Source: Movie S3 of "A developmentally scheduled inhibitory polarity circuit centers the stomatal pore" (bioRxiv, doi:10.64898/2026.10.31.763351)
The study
The authors ask how the two sister guard cells of a stoma, formed by division of one guard mother cell, acquire their shape and pore position. They use live imaging, mutants and altered expression of two polarity proteins in Arabidopsis: MUS, a membrane receptor-like kinase, and OPL2, a scaffold protein without a transmembrane domain.

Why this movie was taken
It follows OPL2 and cortical microtubules together in plants carrying FAMApro:MUS, in which the FAMA promoter changes when MUS is made. Two stomata are in view, each a pair of guard cells separated by a shared (ventral, or inner) wall; the other sides are the outer walls. Magenta is OPL2; grey/white is cortical microtubules. MUS probably also shows in the grey/white channel, but the caption does not say. The microtubules are shown as a 3D projection. Confocal time-lapse, 20 min between frames, 7 frames; the methods describe such time-lapses in young true leaves. No clock or scale bar is visible in the frames seen.

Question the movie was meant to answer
How do OPL2 and the cortical microtubules in each guard cell change over time, if at all, and how do the two relate?

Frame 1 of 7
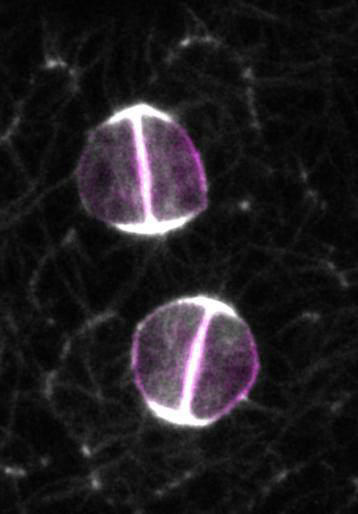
Each stoma is a pair of young guard cells that still has to become two kidney-shaped cells around a pore. The guard mother cells have finished dividing: a complete, nearly straight ventral wall separates each pair, the pairs are still rounded, and no pore is visible. In wild-type guard cells, cortical microtubules come to lie in radial arrays that align cellulose, so that the cells bend as they swell; losing MUS disturbs the symmetry of these arrays and skews the pore (PMC12979522). Here the FAMA promoter alters when MUS is made, testing whether its timing affects OPL2 and microtubule organisation.

OPL2 flanks the ventral wall but also lines the outer walls. In otherwise normal stomata OPL2 goes to the wall shared by the sisters just after division (PMC13342852), and the study's time-lapse without FAMApro:MUS shows no comparable outer-wall lining after division, so the outer pool is probably an effect of mistimed MUS. It is unequal between sisters: about four times stronger in one cell of the upper stoma, and more mildly so in the lower. Since OPL2 lacks a transmembrane domain, partners probably hold it at the membrane. Microtubule-channel signal is intense along the ventral wall and at its ends, though MUS may contribute. Over the cell faces it is mostly diffuse, with faint streaks roughly parallel to the ventral wall and no radial fan.

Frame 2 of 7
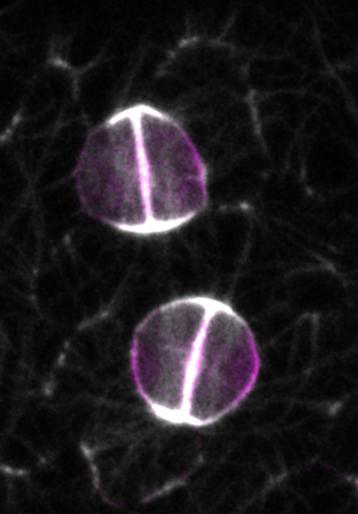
Both guard cell pairs hold their polarity pattern over these 20 minutes, with no visible bending or pore opening. OPL2 still flanks the ventral wall and lines the outer walls, and in each stoma the same sister keeps the stronger outer pool, now about twofold in the lower stoma and threefold in the upper. That persistence suggests a maintained membrane domain rather than a passing fluctuation, probably with OPL2 molecules exchanging within it.

The first sign of microtubule change is on the outer wall of the upper sister with most OPL2: a small microtubule/MUS patch now sits mid-way along that wall, inside the OPL2 domain, with a short streak pointing into the cell. Microtubules may be gathering where OPL2 is concentrated, or MUS may be arriving there. None of the other outer walls has such a patch in mid-wall.

Microtubules in neighbouring pavement cells have visibly rearranged, as expected for arrays that turn over within minutes. The guard cells' ventral-wall and end signal barely moves, so it reflects either a steadily renewed array or stable membrane MUS. Their faces still show only diffuse signal and faint streaks parallel to the ventral wall.

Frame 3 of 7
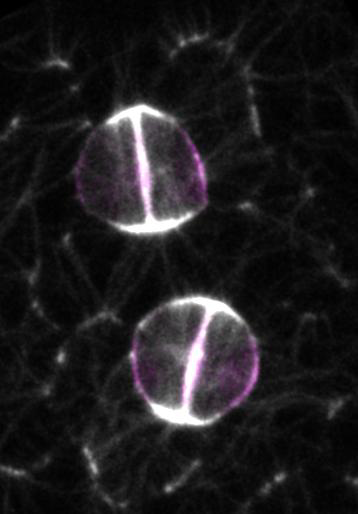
The guard cells may be starting to mark the middle of the ventral wall, where the pore normally forms. In the lower stoma the microtubule/MUS signal there becomes thicker and brighter, nearly twice as wide as toward the wall's ends, and a faint patch extends from it into the sister with less outer OPL2. In the upper stoma a small spot lies beside the mid-ventral wall, in the sister with more outer OPL2. This could be microtubules gathering at the future pore site, MUS accumulating there, or early local wall thickening. No full radial array or pore is visible.

The outer walls are changing too. The patch inside the OPL2 domain of that upper sister is brighter and longer, and small patches now dot both outer walls of the lower stoma. Microtubule/MUS signal is therefore collecting at two opposite places, the mid-ventral and outer walls.

OPL2 keeps its outer-wall domains and the same stronger sister in each stoma. Its signal over the cell faces has fallen to roughly half or less in both stomata, and ventral-wall OPL2 has dropped as well, so bleaching or a focus or display change explains the dimming at least as well as OPL2 leaving the cell faces.

Neighbouring pavement-cell microtubules have rearranged again, with several strands now running between the two stomata.

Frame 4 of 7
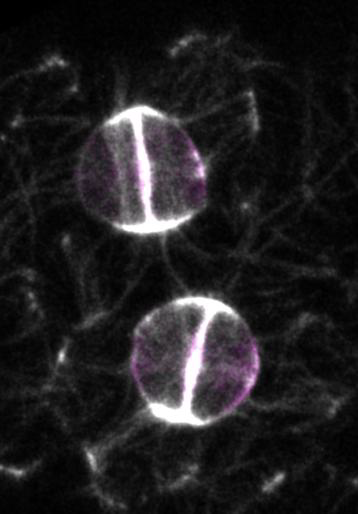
A guard cell has now made the first crosswise microtubule band. In the lower sister with stronger outer-wall OPL2, a broad, faint band runs from the thickened mid-ventral wall to the middle of the outer wall, where a bright microtubule/MUS patch lies within the OPL2 domain. It is a single band, not a radial fan. The patch beside the ventral wall in its sister has faded, so that accumulation was probably transient, although the wall's thickened middle persists.

The upper sister with stronger outer OPL2 has no clear crosswise band yet, but its outer-wall patch has grown abruptly to nearly three times its earlier area. Microtubules may be gathering where OPL2 is concentrated, or MUS may be arriving there. Its sister instead strengthens a streak that was already faintly present parallel to the ventral wall, so that it now runs nearly end to end, probably as a longitudinal bundle. The two sisters thus organise differently, and the larger outer patches are in the OPL2-rich cells.

OPL2 looks thinner on both outer and ventral walls, through real loss, bleaching or masking by a microtubule/MUS channel that is brighter across the whole field here. No pore has opened.

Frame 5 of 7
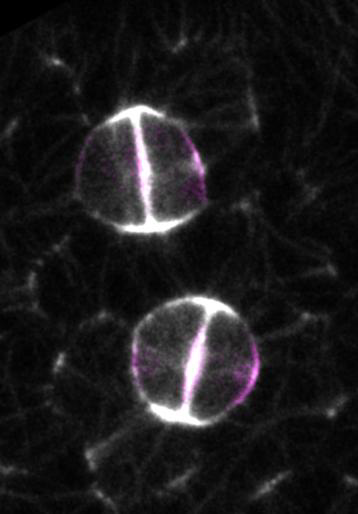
The guard cells are keeping a marked mid-ventral site while crosswise microtubules spread to more cells. In the lower stoma the ventral microtubule/MUS signal is a spindle, widest in the middle and tapering toward both ends. It is no wider than 40 minutes ago, but it has persisted and the thickened stretch is more even along the wall, which fits a sustained prospective pore site with microtubule or MUS enrichment or local wall thickening. No pore has opened.

The crosswise band in the lower sister with more outer OPL2 is still there, though fainter. A weaker streak now leaves the mid-ventral wall in its sister and fades before the outer wall. In the upper sister with more outer OPL2, a faint band also crosses the cell, brightest toward its outer-wall patch. These are probably early crosswise microtubules; still images cannot show from which end they grow.

OPL2 stands out more sharply on the outer walls of the OPL2-rich sister in both stomata, and a weaker pool persists just inside. The sister difference in the lower stoma is now over threefold, so the asymmetry is a feature of both pairs. The upper stoma's end-to-end band has dimmed to about the level it had before its brightening.

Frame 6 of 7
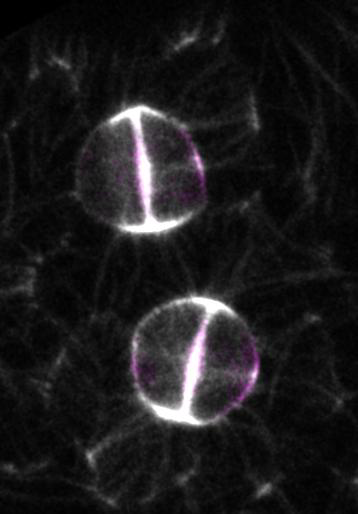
The guard cells are strengthening microtubule bands between the mid-ventral and outer walls. In the lower sister with more outer-wall OPL2, the band is clearer again and runs from the thickened mid-ventral region to a bright microtubule/MUS patch inside the outer OPL2 domain. The upper sister with more outer OPL2 has a fainter band ending at its own bright patch. The lower sister with less OPL2 has a streak that is brightest beside the ventral wall and weak further out. The bands are sparse and do not form a full fan, and nothing here shows whether they extend from the ventral wall, from the outer patch, or from both.

OPL2 on the outer walls has weakened in all four cells, almost disappearing from the weaker side of the upper stoma, while ventral-wall OPL2 holds its level. Some outer-wall OPL2 may be lost or redistributing, though focus, bleaching or masking by the bright patches could contribute. The OPL2-rich sister remains the same one in each stoma. The repeated overlap of patches with this domain fits OPL2 helping to gather microtubules there, but that is a guess.

The mid-ventral thickening persists in both stomata, with no open pore or bending.

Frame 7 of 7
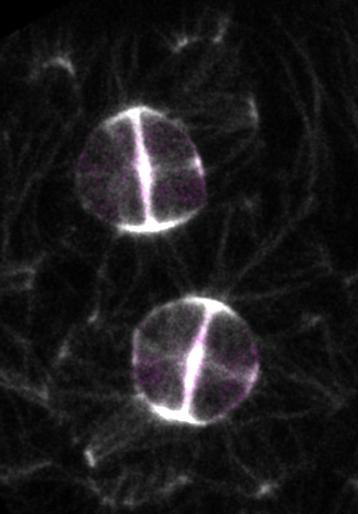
The guard cells have strengthened the microtubule link between the prospective pore site and the outer wall. In the lower stoma, the sister with more outer-wall OPL2 has a distinct strand from the thickened mid-ventral wall to a bright outer-wall patch, and its sister's fainter band now reaches the outer wall too. The upper sister with more outer OPL2 has a similar band, brightest at its outer-wall patch. Its partner shows at most a trace of a crosswise line. The bands have kept their places for 20 minutes or more, so they are maintained structures, still one main band per cell rather than a full fan. They could be organised from the mid-ventral wall, from the outer-wall patches that preceded the clear bands, or from both. In the study's 3D view of older "inverted" guard cells, microtubules converge on OPL2-rich outer walls that have curved inward; if these cells are on that path, the outer patch may be the organising focus. Here the outer walls have not yet bent inward.

Outer-wall OPL2 has thinned in the OPL2-rich sister of both stomata, reducing the asymmetry. Diffuse OPL2 remains over the cell faces, mostly beside the bands. OPL2 may be leaving the cortex as microtubules arrive, though bleaching or masking could explain much of this. OPL2 still flanks the ventral wall, and no pore has opened.

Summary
Young guard cells must mark the middle of their shared ventral wall as the pore site and, in wild type, form radial microtubule arrays that align cellulose so the cells bend. Here both pairs start (0 min) with a complete ventral wall and with OPL2 not only on that wall but also on the outer walls, more strongly in one sister of each stoma. Microtubule signal over the faces is diffuse or faintly parallel to the ventral wall. A microtubule/MUS patch appears inside the strongest outer OPL2 domain by 20 min and grows, and patches appear in the lower stoma by 40 min. The mid-ventral signal thickens over the same period and persists as a spindle; this could be microtubules, MUS or wall material. At 60 min a first faint band crosses the lower OPL2-rich sister, while one upper sister briefly strengthens a longitudinal streak. By 120 min three of the four cells have a band between the mid-ventral and outer walls, including both OPL2-rich sisters. Neither pair bends or opens a pore, so the movie captures early patterning, before visible shape change.

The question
Outer-wall OPL2 is present first, microtubule/MUS patches then gather within it (frames 2–4), and crosswise bands that meet those patches become clear later (frames 4–7). The strongest patches and bands are in the OPL2-rich sister of each stoma, so the two are related in space and in order. This order fits OPL2 marking where microtubules focus, but does not prove it: the mid-ventral wall thickens at the same time, bands touch both sites, one band forms in a sister with less OPL2, and MUS may share the microtubule channel. The sister asymmetry lasts until frame 6. OPL2 signal declines in all pools, most sharply on the face between frames 2 and 3 and on the outer walls late, while ventral OPL2 changes little from frame 5. It also fades in the study's time-lapse without FAMApro:MUS, so bleaching is a likely contributor. That movie shows a similar mid-ventral thickening but OPL2 confined mainly to the shared wall, so the outer pool, not the ventral spindle, is what sets this genotype apart, with one control stoma seen.

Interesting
1. Outer-wall patches precede the clear bands by 20 to 80 min. The outer cortex might capture or nucleate microtubules, so that FAMApro:MUS cells build an array from the wrong side; the study's "inverted" guard cells, with microtubules converging on concave OPL2-rich outer walls, could be the end point. Confidence is moderate for the order, low for the mechanism. Imaging EB1 comets every few seconds, with separately coloured MUS, would show growth direction and identify the patches; following the same cells to maturity would test the outcome.

2. Sister cells differ in both stomata: the one with more outer OPL2 has the stronger band and patch. The lower stoma's other sister still forms a band, first brightest near the ventral wall. OPL2 level might set how early or from where the array forms. Confidence is low to moderate with two pairs. Quantifying both signals in many sister pairs, and in *opl2* mutants carrying FAMApro:MUS, would test this.

3. Pavement-cell microtubules sometimes appear to radiate from the ends of the guard cell pairs (frames 3, 6 and 7). The tendency is slight and no stronger than chance alignments elsewhere in the tissue, so confidence is low. If real, neighbours might be responding to stress from the swelling pair; ablating a guard cell or changing turgor while imaging the neighbours would test this.

